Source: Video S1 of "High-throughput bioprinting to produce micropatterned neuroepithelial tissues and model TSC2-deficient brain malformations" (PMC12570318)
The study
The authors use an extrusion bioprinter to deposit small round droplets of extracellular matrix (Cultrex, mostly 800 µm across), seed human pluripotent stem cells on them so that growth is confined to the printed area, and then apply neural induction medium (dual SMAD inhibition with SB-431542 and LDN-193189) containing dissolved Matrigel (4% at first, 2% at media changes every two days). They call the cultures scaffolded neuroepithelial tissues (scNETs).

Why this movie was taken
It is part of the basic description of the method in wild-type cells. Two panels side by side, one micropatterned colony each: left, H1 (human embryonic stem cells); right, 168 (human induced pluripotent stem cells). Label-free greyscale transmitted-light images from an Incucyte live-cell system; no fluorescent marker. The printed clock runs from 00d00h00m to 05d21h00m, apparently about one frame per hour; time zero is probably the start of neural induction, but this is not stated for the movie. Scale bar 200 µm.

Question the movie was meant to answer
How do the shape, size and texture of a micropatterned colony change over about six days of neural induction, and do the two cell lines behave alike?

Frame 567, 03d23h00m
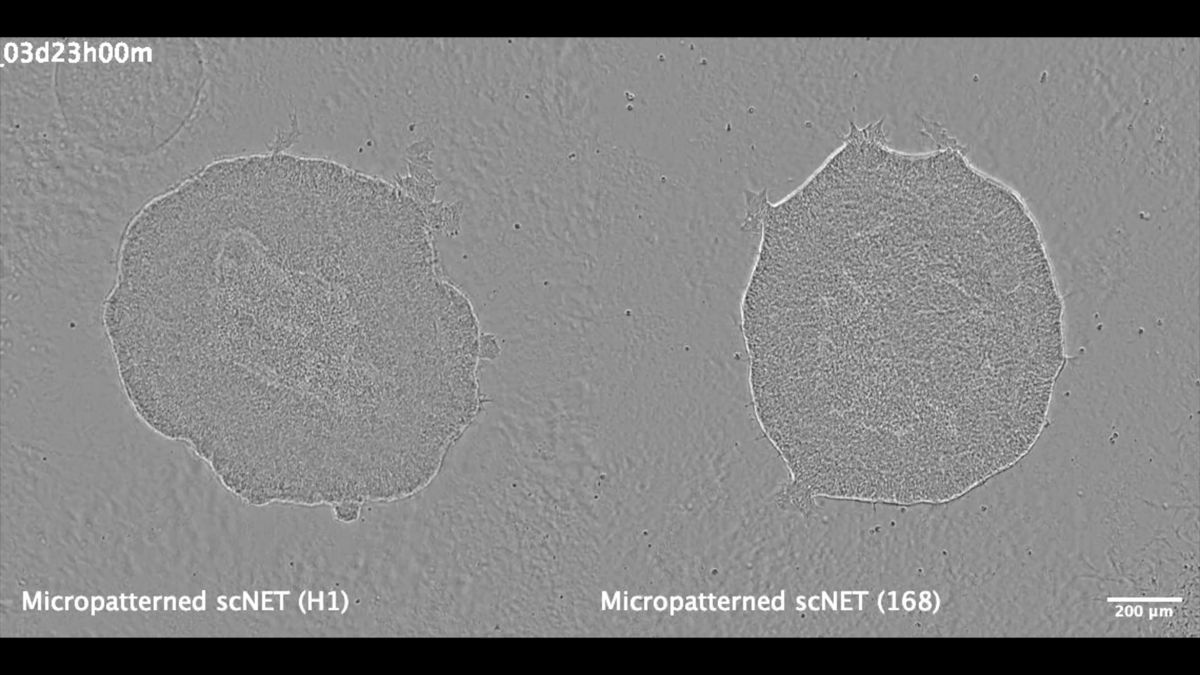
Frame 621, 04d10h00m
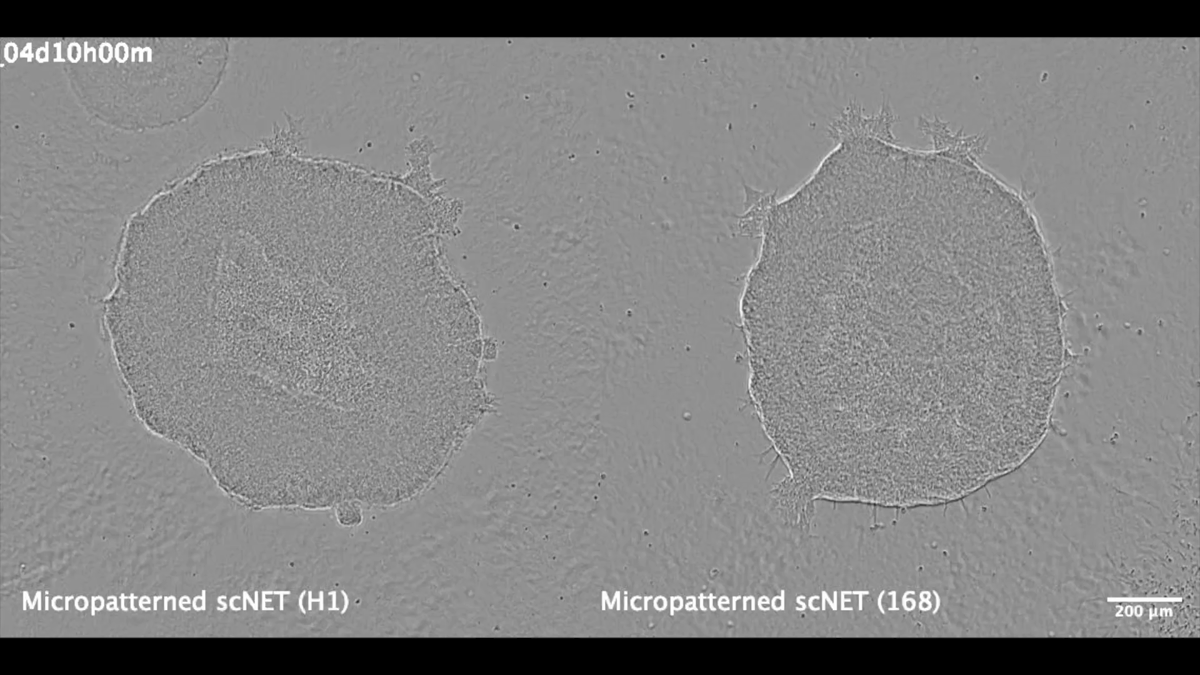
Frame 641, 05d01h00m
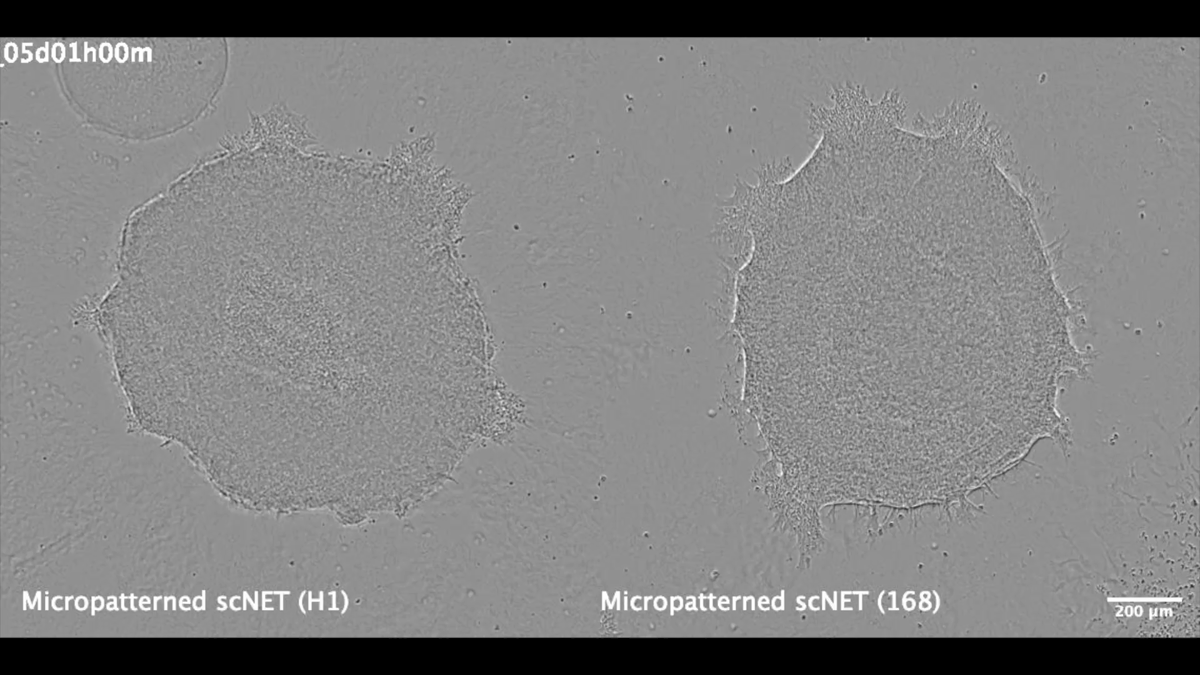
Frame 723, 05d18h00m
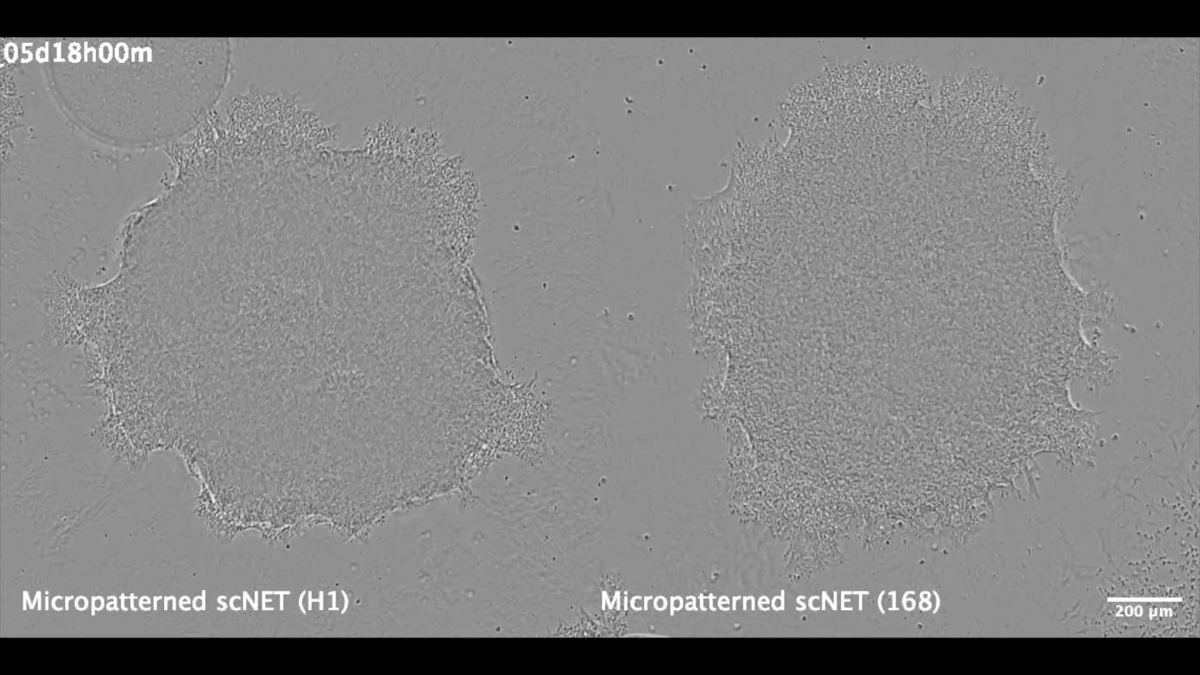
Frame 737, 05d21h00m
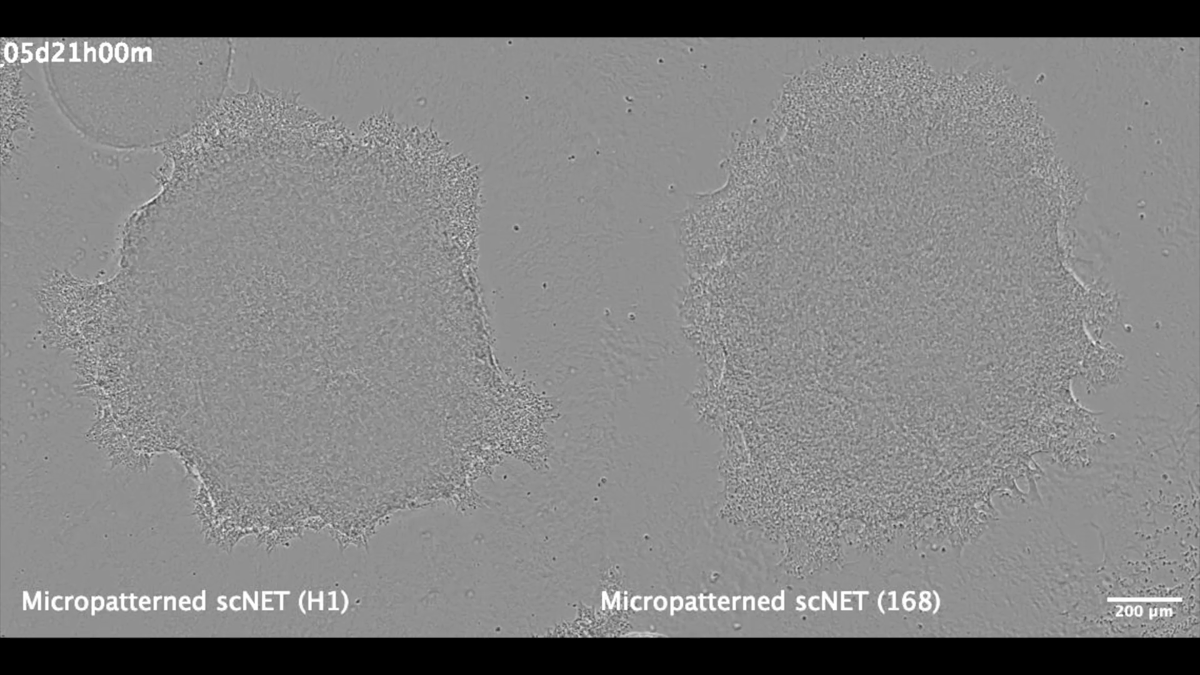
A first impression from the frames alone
Collective escape from the printed boundary on days 4–5, soon after the expected day 4 feed. Frames: thin processes appear from about 04d02h in 168, then dense fans cross the former boundary in both colonies; 168 corner spikes also lengthened around 01d22h–02d03h. Background: Matrigel-containing medium is changed every two days, but the times are not marked. Inference: episodes of protrusion may follow fresh Matrigel accumulating on the surrounding surface. Secreted matrix or a change of identity could also explain it. The gap from 04d11h to 04d23h hides key timing.

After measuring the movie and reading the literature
Neural colonies outgrow their printed circles after day 4
In both filmed normal colonies of stem cells becoming early brain tissue, the colony starts enlarging around day 3 and sends sheets of cells past the printed circle during days 4–6, but the movie cannot show whether fresh medium triggers this.

The decisive tests, shifting the day 4 feed or leaving out Matrigel, cannot be run on these files. What follows separates what is seen from its untested cause.

Seen: both filmed wild-type colonies (2 of 2) first shrink, change little until about day 3, then enlarge. During days 4–6 textured fans with spiky fronts cross the old margin, until 83% (H1) and all (168) of edge directions lie over 60 µm beyond their 30 h position. Drift does not produce this. Of the two filmed TSC2-/- colonies, H1 fringes and 168 keeps mostly smooth lobes to day 6. Stills add two other wild-type colonies in Fig S3C and two in Fig S3B.

The first reader's timing needs correcting. The 168 colony has spikes at corners between concave bright arcs at 01d21h–01d23h, which become small fans before day 4; H1 has small fans at 03d23h. Area growth breaks upward at 66 h in H1 and 71 h in 168, and the fastest spread comes at 131–141 h. Missing scans, 04d12h–04d22h, hide the change from hairs to broad fans.

Does a feed trigger it? The evidence is mixed. For: TSC2-/- H1 sprouts hairs at 03d22h–04d04h, its area slope breaks at 96 h, and 168 spike area breaks at 101 h. Against: wild-type growth starts earlier, and slopes after 96 h do not exceed those at 72–84 h. But image disturbances occur at 22–23, 46, 69–71 and 95–96 h. Any of them may be a feed, including the one near the area break. Developmental time and feeding cannot be separated.

My reading, which is inference: the print was never a strict barrier. Thermanox is not reported to be blocked, and the medium contains Matrigel, so a growing neuroepithelium spreads onto a surface that gains matrix. Against it, the smooth TSC2-/- 168 colony shows that medium and size are not sufficient, and early protrusions did not predict later advance by angle. An identity change is less likely, because a similar skirt is PAX6-positive in one stained, unfilmed colony.

The paper shows the fringe in stills but its text speaks only of growth and thickening. Figs 2, 4 and S4 were not opened as images. Coherent radial outgrowth was already shown by PMC6205811 when surfaces were made to capture matrix. What remains is an unplanned case on printed droplets, and a caution that projected area at day 6 may include cells beyond the print.

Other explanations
1. Feeds trigger episodes of protrusion (about 20% as the main trigger; not tested).
For: TSC2-/- H1 hairs appear at 03d22h–04d04h, with area slope 3.4 to 10.1 and a break at 96 h (94–97); WT 168 spike area breaks at 101 h; slopes rise modestly in WT from 84–96 to 96–107 h (2.5 to 4.6; 3.1 to 4.6); early 168 spikes lengthen near 46–51 h; image disturbances at 46 and 95–96 h fit two-day feeds.
Against: WT area growth breaks at 66–71 h; slopes after 96 h do not exceed those at 72–84 h; no clear area step at 48 h; the strongest advance is about 35 h after an expected day 4 feed; 1 of 4 filmed colonies barely fringes under the same written protocol.
Caveat: disturbances also occur at 22–23 h and 69–71 h. If the one near 70 h was a feed, the area break would coincide with it, so the 66–71 h break is not decisive.

2. Identity change, such as neural crest or EMT (about 7%). Spiky edge for; PAX6-positive skirt in 1 stained colony and coherent advance against. No crest marker was used.

3. Neurites (about 3%): few MAP2+ cells are reported, and the fans are sheets.

4. Overconfluence pushing cells out (about 10%, overlaps with the best explanation): the authors say tissues become overconfluent and die past day 6.

5. Focus or drift artefact (under 1%): shifts at or below about 0.3 px apart from one 6 px jump in H1 at 22 h.

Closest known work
PMC6205811 (eLife 2018; opened, passages read) is nearest: micropatterned human neuroepithelial tissues expand radially as coherent multilayered tissue with a PAX6+ core when the surround is made to capture matrix such as laminin; inert PEG keeps them confined. Left as new here: only that it happens without deliberate release on bioprinted droplets, with an hourly time course in two WT colonies.

PMC4456773 (abstract seen only), cited there: RGD release gave migration of single cells.

PMC12527913 (abstract only): epithelial edges crawl where convex and close by purse string where concave; resembles the corners and concave arcs here, but in other epithelia.

PMC7927627 (passages read) and PMC12330715 (passages read): micropatterned neural tissues; no boundary escape in the passages returned.

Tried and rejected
Feed times from debris turnover, background correlation and shifts: disturbances near 22–23, 46, 69–71 and 95–96 h; feeds could not be fixed.

Early spikes predicting later fans by angle: null in both WT colonies (rho for local protrusion −0.09 to 0.08, p 0.27–0.71; 168 early gain rho 0.09–0.22, p 0.11–0.32). By eye the corner fans do broaden, but the measurement does not support it.

Segmentation of TSC2-/- 168, and of TSC2-/- H1 after about 126 h in a check, failed and was discarded; 168 was judged by eye. Spike metric in WT H1 rises at 78–84 h and falls back, so it was not used. Late 168 outlines are near the field edge and approximate.

